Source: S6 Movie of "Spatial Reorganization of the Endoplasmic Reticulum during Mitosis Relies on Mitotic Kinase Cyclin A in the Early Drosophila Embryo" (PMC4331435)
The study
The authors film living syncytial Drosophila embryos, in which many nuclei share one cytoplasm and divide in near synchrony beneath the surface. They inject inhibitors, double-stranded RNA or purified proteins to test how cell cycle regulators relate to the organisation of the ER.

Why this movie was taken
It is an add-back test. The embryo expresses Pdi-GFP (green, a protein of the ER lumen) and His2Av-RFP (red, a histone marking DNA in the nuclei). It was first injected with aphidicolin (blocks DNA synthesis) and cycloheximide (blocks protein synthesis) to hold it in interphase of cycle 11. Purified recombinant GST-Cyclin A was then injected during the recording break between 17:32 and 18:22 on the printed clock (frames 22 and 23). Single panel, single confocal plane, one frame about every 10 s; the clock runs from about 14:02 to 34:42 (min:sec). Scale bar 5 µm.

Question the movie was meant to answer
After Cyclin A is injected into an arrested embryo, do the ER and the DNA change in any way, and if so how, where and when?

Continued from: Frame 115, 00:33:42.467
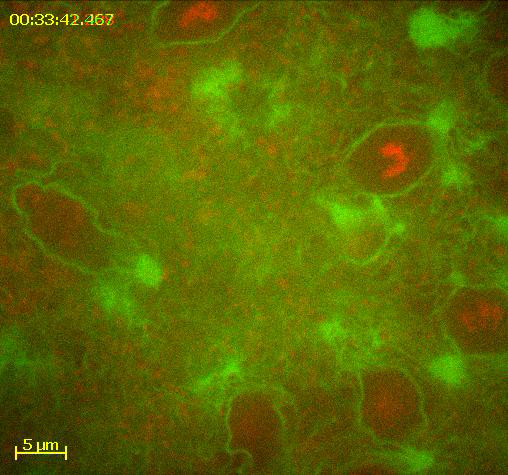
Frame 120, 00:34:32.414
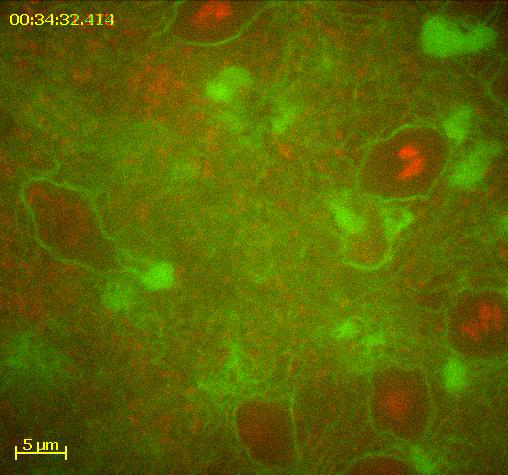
Near the end of the recording, the embryo remains in a prometaphase-like but disordered state: chromatin is condensed in some nuclei, yet none clearly aligns or segregates it. The upper nucleus's C-shaped His2Av-RFP mass gradually narrows at its bend into a small lobe and an oblique bar. These lobes do not move apart, so regrouping or tilting is likelier than anaphase. The joined nucleus's separate pieces sharpen, the top-edge nucleus keeps a broad, wedge-like mass, and the lower-middle nucleus gains only a diffuse central concentration. In the left-edge and lower-left nuclei, the diffuse histone signal is no brighter than the nearby cytoplasm, so they are not holding histone as interphase nuclei did, and their chromatin may lie outside this section.

ER keeps coalescing at likely centrosomes. Beside the upper nucleus, the lower Pdi-GFP focus enlarges as it merges with neighbouring patches, while the upper stays distinct. Below it, a hollow triangular body forms, and the curved rim deepens into a cup around the grazed crescent nucleus. The ER focus at the joined nucleus's upper-left corner fades, weakening the case for sustained pulling.

Overall, Cyclin A was followed first by ER rims, then together by denting, histone loss and uneven condensation, though without a buffer control here.

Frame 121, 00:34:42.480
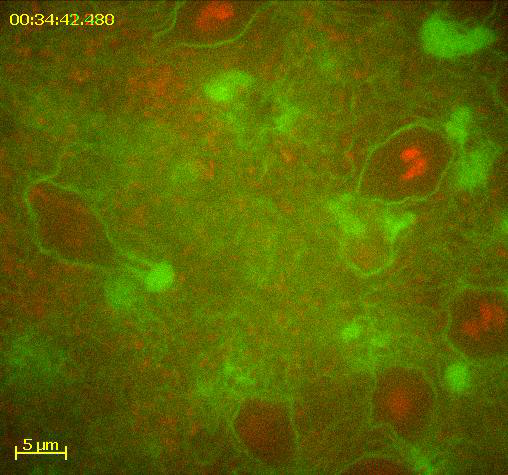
The recording ends with the embryo still in its disordered, prometaphase-like state. The upper nucleus's two histone lobes keep their shape and spacing, again arguing against anaphase, and the joined nucleus's pieces remain unaligned. Unreplicated chromosomes lack sister chromatids to pull toward opposite poles, and cycloheximide blocks new Cyclin B, so either could explain why condensation leads no further, though neither is tested here.

ER shifts only locally in these 10 seconds. The triangular Pdi-GFP body fills in, so its hollow was probably a passing section rather than a stable structure. The cup's rim becomes more complete on its left side around faint histone signal, which further supports a grazed nucleus. The ER body below the joined nucleus becomes rounder, and ER strands still link the left-edge nucleus's tapered end to its bright body, consistent with microtubules holding the envelope near an unlabelled centrosome.

Pdi-GFP remains outside the clearly sectioned nuclei, so no ER invasion is seen up to the last frame.

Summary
In these embryos, nuclei share one cytoplasm, and in other work cyclin-activated Cdk1 drives both chromosome condensation and ER gathering at mitosis. Aphidicolin and cycloheximide held this embryo in interphase: from 14:02 to 17:32, His2Av-RFP was diffuse and Pdi-GFP marked an even ER meshwork outside smooth nuclei. Cyclin A was added by 18:22, with little response for about four minutes. ER then drew into nuclear rims (22:30-24:32). From about 25:30, diffuse histone fell in nearly all nuclei together, probably as envelopes became leaky. At 26:12-26:22 one nucleus dented, with ER piling into the dent, and chromatin turned mottled in two nuclei. By 28:02 chromatin had clumped and nuclei had buckled and shrunk. Dense ER bodies then lay beside nuclei and in open cytoplasm, probably around unlabelled centrosomes, including a ring closed by 29:42. Several nuclei stretched into ovals (29:42-30:22), and ER kept splitting, merging and compacting until 34:42. No chromatin separated, no stable plate was established, and ER did not clearly invade nuclei. Cyclin A-Cdk1 probably drove a disordered entry into a prometaphase-like state.

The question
Yes, both change. ER responds first: Pdi-GFP at nuclear rims climbs from level with the cytoplasm to about 9% above it by 23:22 and 13% by 24:32, some of it perhaps focal. The DNA follows about three minutes later: histone leaves nuclei from 25:30, mottling starts at 26:22 with the first dents, and clumps are clear by 28:02-28:42. ER masses form at those dents and become bright bodies at presumed poles (28:42, 31:42, 34:42). Condensation stays uneven; one nucleus at the top edge held a compact bar (31:02) that later loosened. The paper's separate arrested embryo without Cyclin A keeps flat rims, smooth nuclei and its histone enrichment to 30 minutes, so the arrest itself does not produce this. The movie answers what, where and when, but cause only partly: the field changed at injection, and there is no buffer or GST injection, Cdk1 readout or second embryo here.

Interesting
1. ER bodies form away from visible nuclei (29:42, 31:42), and two sit at one end of the left-edge nucleus. Centrosomes may have detached or failed to separate to opposite poles, suggesting ER follows asters rather than nuclei. Moderately sure; nuclei could lie out of plane. Test: label centrosomes and microtubules, image in depth, and add colchicine, which in other work blocks ER gathering at poles but not at the envelope (PMC6932760).

2. In the untreated embryo, chromatin is granular at least a minute before nuclei dent; here rims come about three minutes before any chromatin change, and mottling coincides with denting. ER gathering may need less Cdk1 activity than condensation, or stalled replication may delay condensation. Moderately sure of the order, unsure of the reason. Test: titrate Cyclin A with a Cdk1 sensor, with and without aphidicolin.

3. Diffuse histone falls to the cytoplasmic level while Pdi-GFP stays out, so envelopes probably become permeable with their membranes in place. Nuclei that look diffuse at 34:42 may therefore simply be cut away from their chromatin. Fairly sure of the loss, less of its route. Test: follow a nuclear-import reporter, lamin and tubulin through whole nuclei, or add Cyclin B to see whether alignment resumes.

